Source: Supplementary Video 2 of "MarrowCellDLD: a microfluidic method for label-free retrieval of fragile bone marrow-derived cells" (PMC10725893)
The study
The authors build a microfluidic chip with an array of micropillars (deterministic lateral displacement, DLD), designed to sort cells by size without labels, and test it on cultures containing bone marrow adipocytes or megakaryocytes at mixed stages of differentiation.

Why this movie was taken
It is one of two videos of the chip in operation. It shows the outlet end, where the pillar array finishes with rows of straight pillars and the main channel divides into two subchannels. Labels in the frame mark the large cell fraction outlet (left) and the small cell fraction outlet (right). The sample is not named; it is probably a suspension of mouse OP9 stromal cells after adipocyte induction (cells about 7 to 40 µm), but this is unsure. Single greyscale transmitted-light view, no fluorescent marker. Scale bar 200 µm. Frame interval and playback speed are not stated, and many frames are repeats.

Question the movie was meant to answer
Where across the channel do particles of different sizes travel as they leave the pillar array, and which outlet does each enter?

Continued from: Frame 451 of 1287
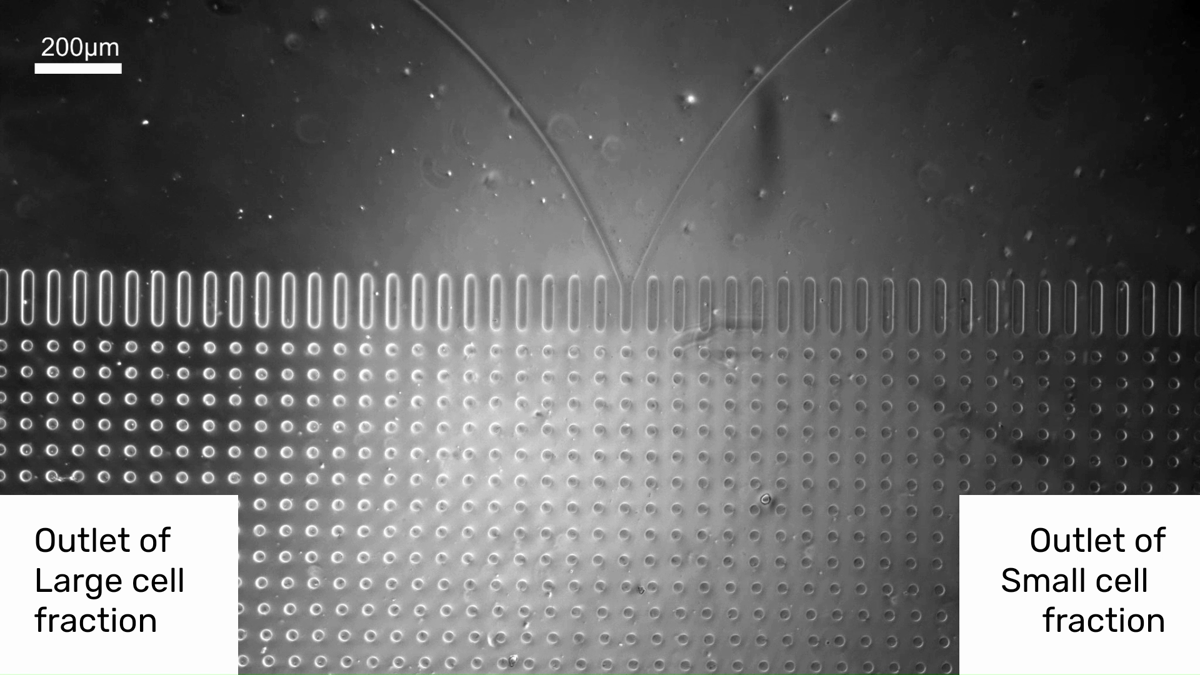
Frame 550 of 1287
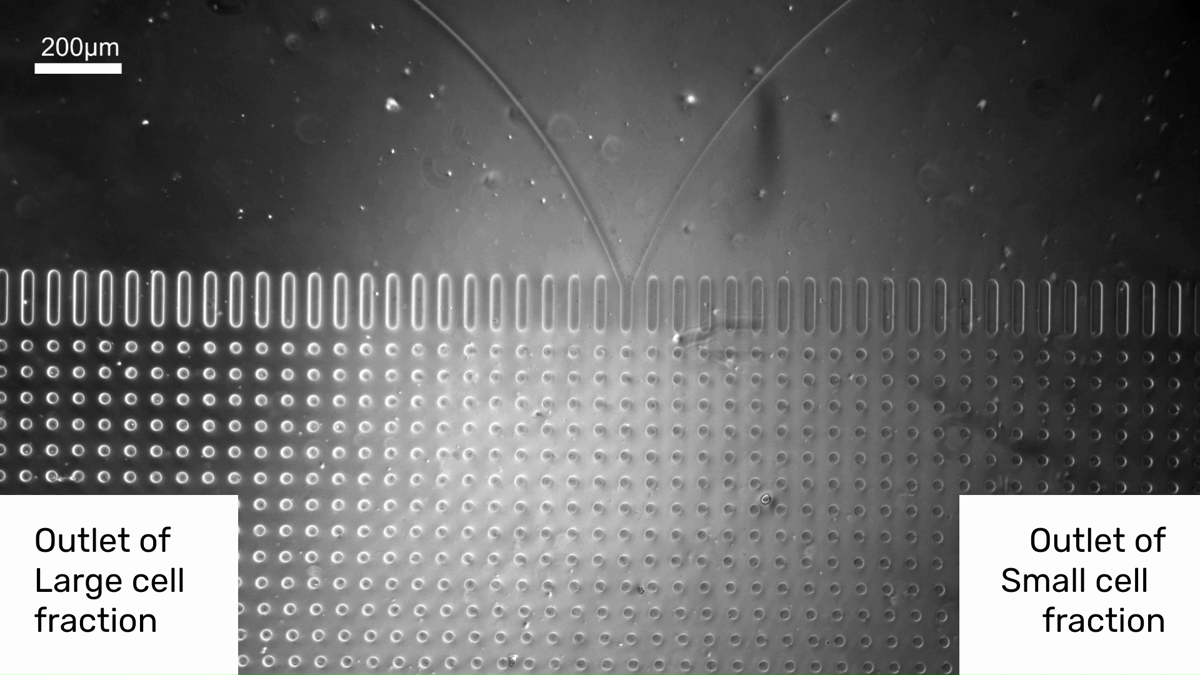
The array now delivers three large bodies within a short time. They cross the posts and enter the large-fraction outlet about 300, 350 and 700 µm from the divider. The two nearer ones shift 20–30 µm toward the large side while crossing roughly 300 µm of leaning columns, close to the lean of the columns themselves, then run nearly straight through the aligned rows. This is what bumping predicts: displacement where the rows are offset and little where they are not. All three fit lipid-filled adipocytes, though clumps remain possible. One of them, still in the subchannel, is about 30 µm long with blur.

Another bright body is being displaced too, but from farther back. It enters about 130 µm onto the small side, shifts some 30 µm toward the large side in the leaning columns, then stops shifting in the aligned rows and now sits at the straight pillars about 120–150 µm onto the small side. It behaves like a cell above the critical diameter that has not been moved across in time. It travels more slowly than bodies farther out, perhaps because flow is slower just ahead of the divider. Its outlet is not yet settled.

The small-cell stream continues in its outer lane, and a middling body passes about 580 µm onto the small side.

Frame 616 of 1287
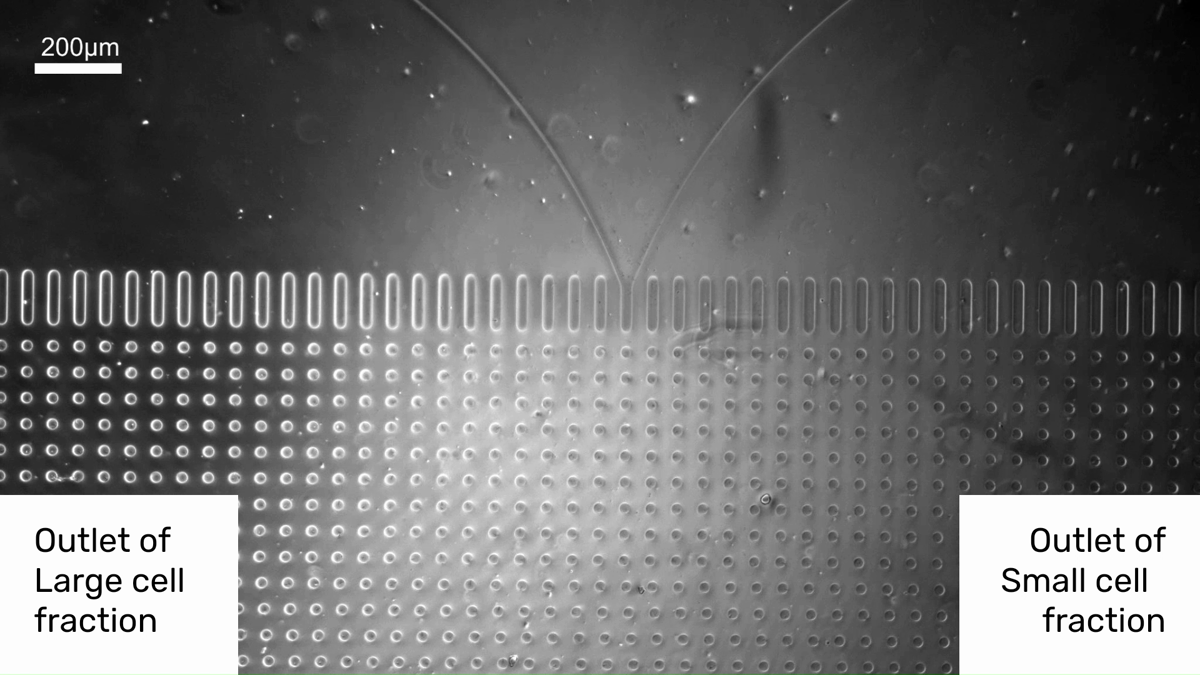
The bright body left open in the last note is now sorted: the flow carries it through the straight pillars into the small-fraction subchannel, about 150 µm from the divider. It is swept outward along the divider wall and then leaves. It had been shifting toward the large side wherever the rows were offset, so the likeliest reading is that it entered too far over, or began displacing too late, to cross the divider before the array ended. It could be a partly lipid-filled adipocyte near the critical diameter, a softer cell, or a small clump. Its exit beside the divider suggests that size alone does not decide the outcome near the cut.

The large bodies have cleared, with no evident successors, so their supply is irregular.

A single bright body, about 17 µm wide and 25–30 µm long with blur, now sits among the last round posts about 455 µm onto the small side. It advanced through the posts with no drift toward the large side, moving slightly the other way, as expected of a cell that follows the streamlines. Farther out, the stream of smaller probable stromal or immature cells continues.

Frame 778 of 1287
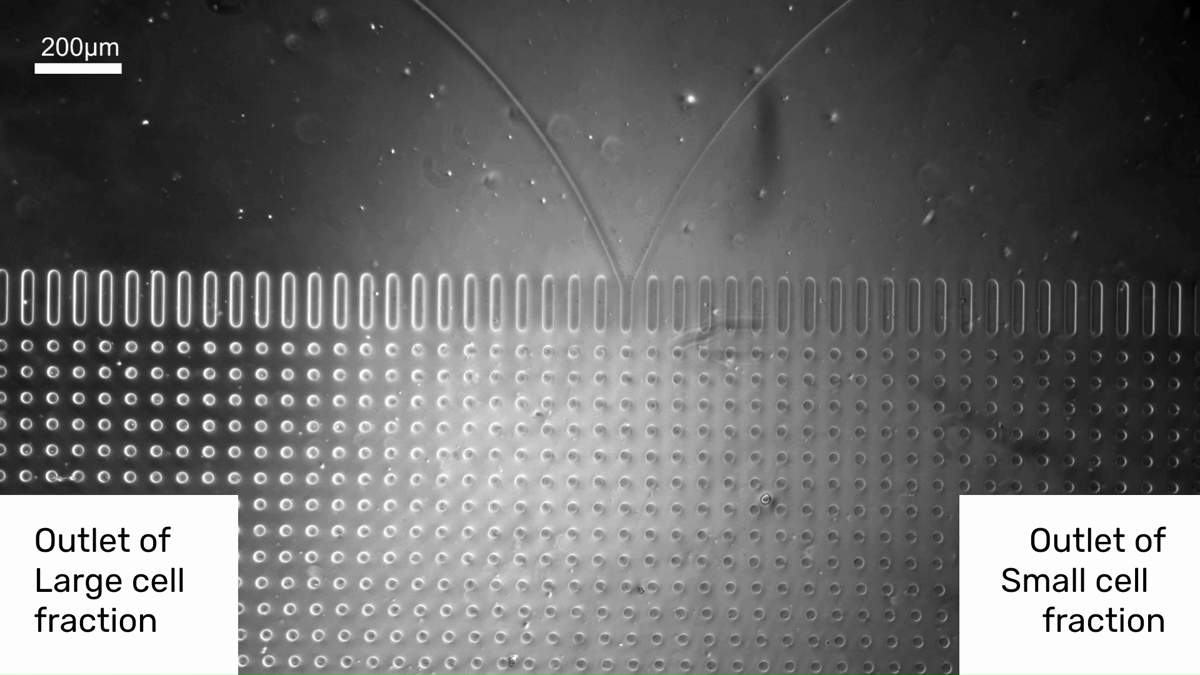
The array delivers one more large body to the large-fraction outlet. It enters about 350 µm onto the large side, moves roughly 30 µm further that way across the leaning columns at about the lean of the columns, and leaves the straight pillars about 410 µm from the divider. This is another clear match to displacement along the posts. Beyond the pillars it swings outward much faster on the diverging streamlines and leaves. It is bright, about 19 µm wide and under 30 µm long with blur, so a lipid-filled adipocyte fits, though a clump is possible. No break-up is visible.

On the other side, the bright body among the last posts has left by the small-fraction outlet. Other middling bodies follow it, leaving about 590–720 µm from the divider and shifting away from the large side as they cross the posts. A streaked body now lies in that subchannel about 700 µm from the divider. The outer stream of probable stromal or immature cells thins toward the end but continues. The stuck body remains fixed.

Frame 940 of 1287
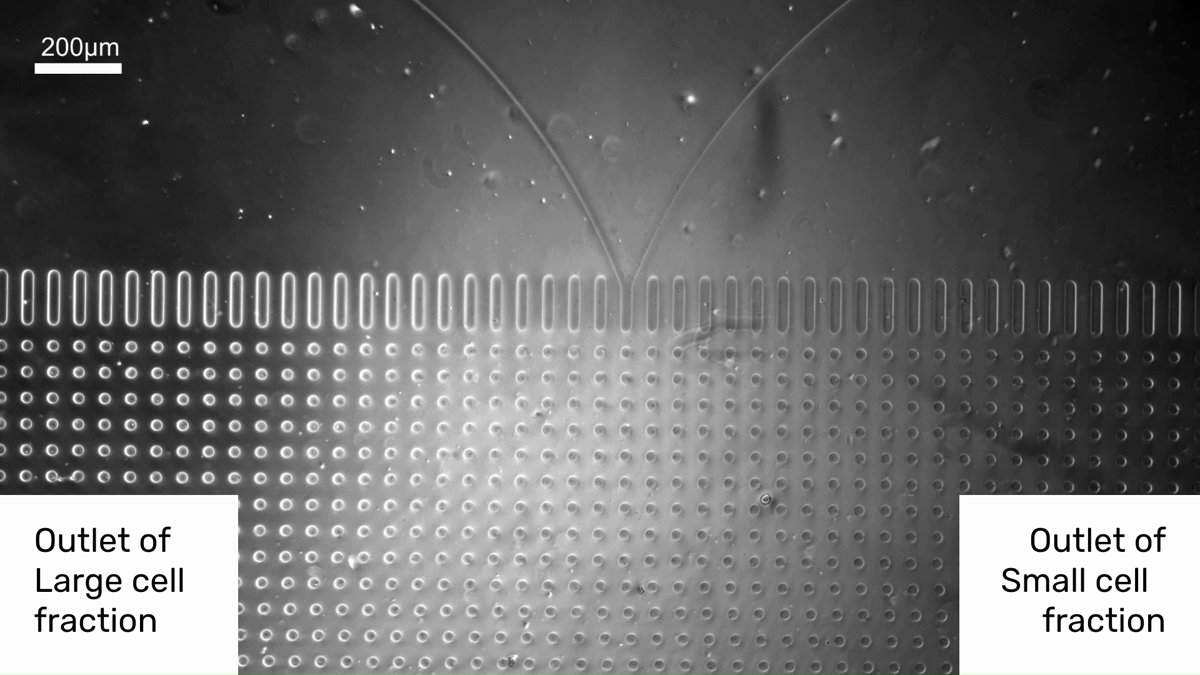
The array keeps delivering small material through a long gap in large bodies, which then return late in the interval. Small bodies, about 13 µm wide, pass continually down the outer small-fraction subchannel, mostly more than 800 µm from the divider. They are probably stromal cells or immature adipocytes, though debris remains possible.

One bright body then crosses the posts about 150 µm onto the large side with almost no sideways shift, leaves the straight pillars about 165 µm from the divider, and is now leaving the view, carried outward by diverging streamlines. A second, about 30 µm long, is among the round posts, where it has moved from about 610 to 630 µm onto that side within the leaning columns. Both fit lipid-filled adipocytes, but only the outer one shows displacement along the posts here.

On the small side, two middling bodies enter about 190 and 215 µm from the divider line, cross the posts without moving toward the large side, and take the small-fraction outlet. The second is one of two streaked bodies now in that subchannel; the other probably came through the posts about 460–500 µm out. Since they follow the flow where larger bodies are bumped, they are probably below the critical diameter or soft, and motion blur exaggerates their length.

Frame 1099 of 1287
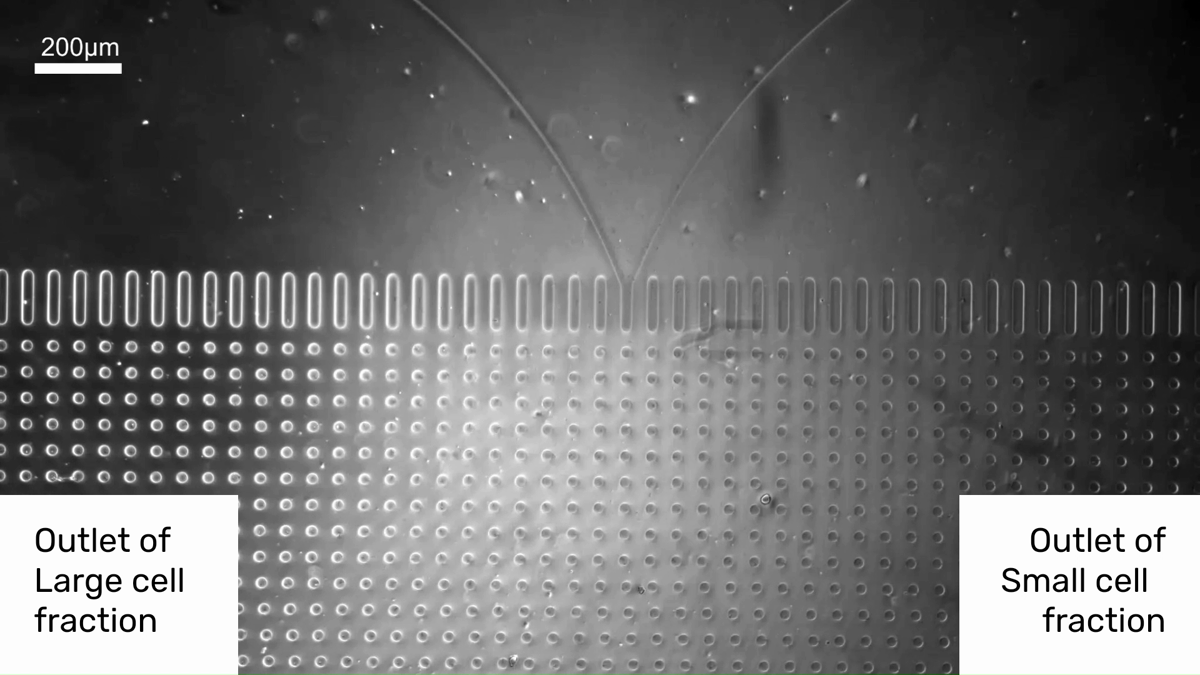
The flow finishes sorting the large body left among the round posts, which crosses the last aligned rows almost straight, enters the large-fraction subchannel roughly 650 µm from the divider, and leaves intact. Its small outward drift there fits spreading streamlines, since those rows cannot bump it. A gap in large bodies follows.

A smaller bright body then climbs slowly through the posts about 110–140 µm onto the large side and passes the straight pillars close to the divider wall. It looks about 17 µm wide. It shifts only slightly toward the large side, less than the lean of the columns, as expected of a cell near the critical diameter that is bumped only some of the time. Its later outward course follows the wall.

Opposite, two middling bodies enter about 340 and 375 µm onto the small side, show no drift toward the large side among the posts, and are now in the small-fraction subchannel about 550 and 660 µm from the divider. With an earlier body having left just across the divider, this supports a cut through middling sizes, where partly lipid-filled cells could go either way. The outer stream of probable stromal or immature cells continues.

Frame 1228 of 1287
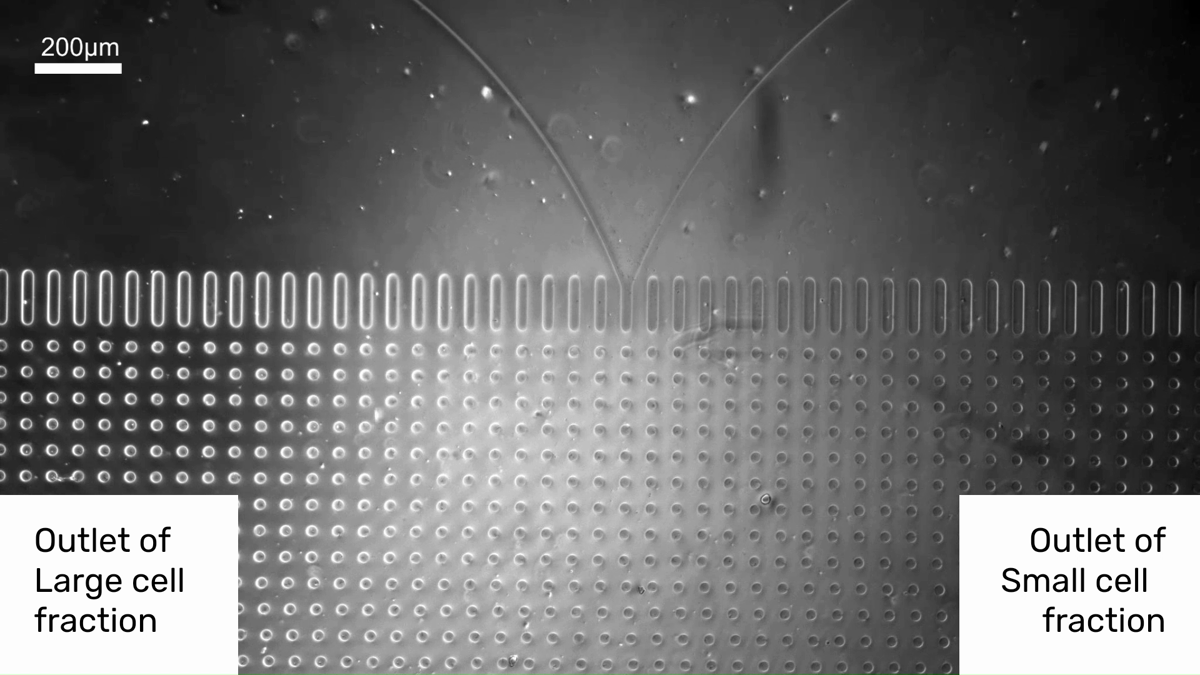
The flow sorts two more bodies on the large side of the cut, and they behave differently. The first enters about 170 µm from the divider, shifts some 30 µm toward the large side at about the lean of the columns, and leaves by the large-fraction outlet. It looks about 17 µm wide. The second enters only about 50 µm onto the large side and hardly shifts at all, although it looks at least as wide, about 20 µm. It passes the divider on the large side, is swept outward along the wall's curve, and stays intact. Near the divider, then, apparent size does not predict displacement; softness, focus or height in the channel may matter, and starting position decides the outlet. A partly lipid-filled cell could leave on either side.

The previous near-wall body left by the same outlet. Another bright body is now among the posts about 575 µm onto the large side, after moving roughly 30 µm that way through the leaning columns, again as bumping predicts. Opposite, probable stromal or immature cells keep passing, now roughly 950–1,250 µm from the divider.

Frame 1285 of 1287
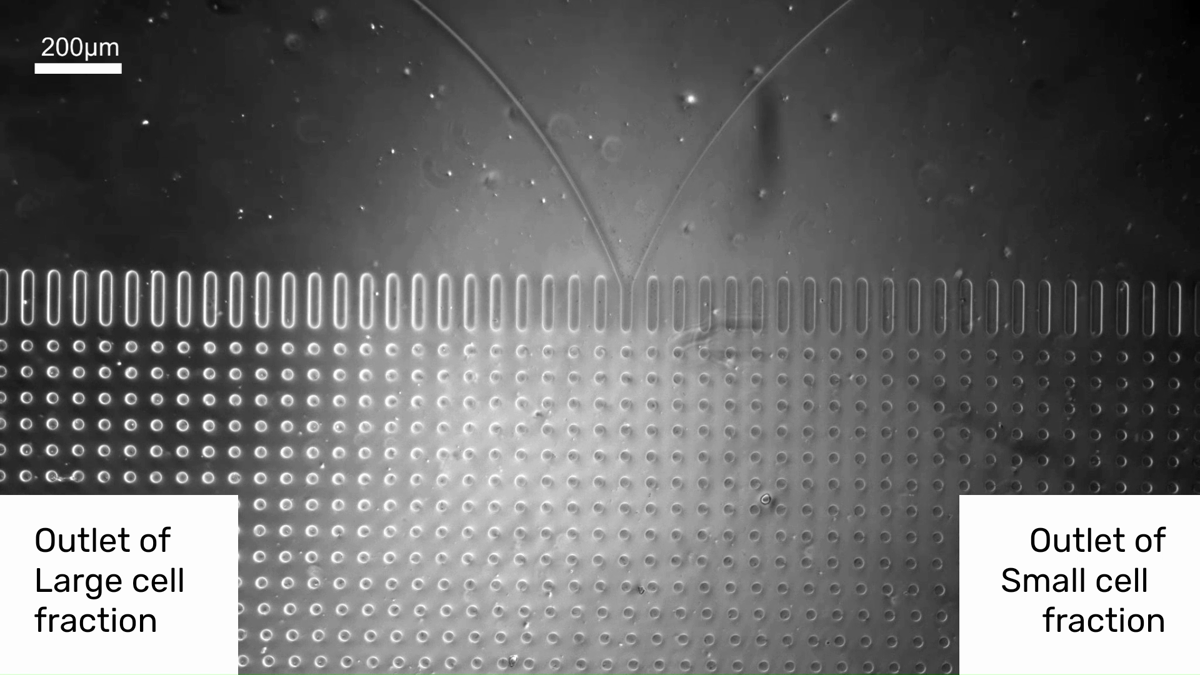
The flow delivers the large body left among the posts to the large-fraction outlet, completing the movie's last clear large track. It crosses the final aligned rows almost straight, advancing about 280 µm into a slot between straight pillars with no measurable sideways shift, having already shifted in the leaning columns before them. Beyond the pillars it swings outward by more than 350 µm before leaving the view, on the dividing streamlines. It emerges bright and in one piece, as an intact lipid-filled adipocyte would, though a clump would look similar. The near-divider body leaves by the same outlet.

No large body follows. The small-cell stream is thinner but still moving in its outer lane, with a few probable stromal or immature cells among the posts and in the subchannel, so flow has not stopped. The stuck body stays fixed.

Overall, large bodies exit on the large side and small ones on the other, with position as well as size deciding outcomes near the divider. The leaning columns show displacement directly, but its much larger upstream part is out of view. Lipid content and viability remain untested here.

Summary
The system is a mixed suspension, probably OP9 stromal cells after adipocyte induction, carried through a pillar array. The companion movie labels adipocytes as moving in displacement mode and progenitors in zigzag mode; here the sample is unnamed. Cells above a critical diameter are bumped along offset post columns, while smaller cells weave between them. Adipocytes usually swell as they store triglyceride, so size loosely reports maturation.

The view includes both kinds of rows. Upstream columns lean toward the large-fraction side by about 9%; the last nine rows of round posts are aligned. Fourteen large bodies cross to the large-fraction outlet, besides one already there at frame 1. Those more than about 170 µm onto that side drift outward by about 7–10% of their advance in the leaning rows, matching the columns, and only about 3% in the aligned rows, where spreading streamlines suffice. Middling bodies on the small side mostly run straight in the leaning rows. A stream of small bodies, probably stromal or immature cells, runs down the outer small side for the whole movie. No break-up is visible. The frame interval is unstated, so real speeds are unknown.

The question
The movie answers this well for position and outlet, less well for size. Large bright bodies, about 16–23 µm wide and 20–35 µm long with blur, leave the array about 55–700 µm onto the large-fraction side and enter that outlet (for example frames 109, 301, 346, 550, 698, 976, 1248). Small bodies, about 13 µm wide, leave mostly more than 800 µm onto the small side and enter that outlet in nearly every view. Middling bodies, about 12–17 µm wide, leave between about 150 and 800 µm onto the small side (frames 97, 250, 358, 595, 640, 940, 1099). This order agrees with a critical diameter near 15 µm, a rough estimate for rigid spheres from the post geometry (PMC12113680). Blur and focus limit sizing, most of the array is out of view, and nothing identifies cell type, so efficiency and purity cannot be judged.

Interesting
First, size alone does not decide outcomes near the divider. One body starting about 130 µm onto the small side shifted some 30 µm along the columns yet still left by the small outlet (frames 505–595), while several bodies 16–21 µm wide within about 150 µm of the divider on the large side hardly shifted (frames 205, 900, 1087, 1198). Starting position explains the first; bodies near the critical size, or softer ones, may explain the others, since softer cells act smaller in such arrays (PMC4213443). Confidence is moderate for the tracks, low for the cause. Fixed and live cells, plus rigid beads of matched size, could be compared with high-speed imaging.

Second, large bodies are scarce beside the steady small stream: fourteen arrivals in the whole movie against typically 5–15 small bodies in any one view. Their arrival is irregular, but no more clustered than chance would give. Mature adipocytes may be a minority, or may float (PMC6027917) and be lost in the feed. Density-matched medium, gentle mixing and inlet counts would test this.

Third, large bodies stay in one piece, and one shows bright lobes (frame 310). These could be lipid droplets in an intact adipocyte or adhering cells that shear does not separate. Intactness at this resolution is fairly sure; identity and viability are not. Lipid, nuclear and viability dyes, with free lipid measured before and after sorting, would distinguish them.

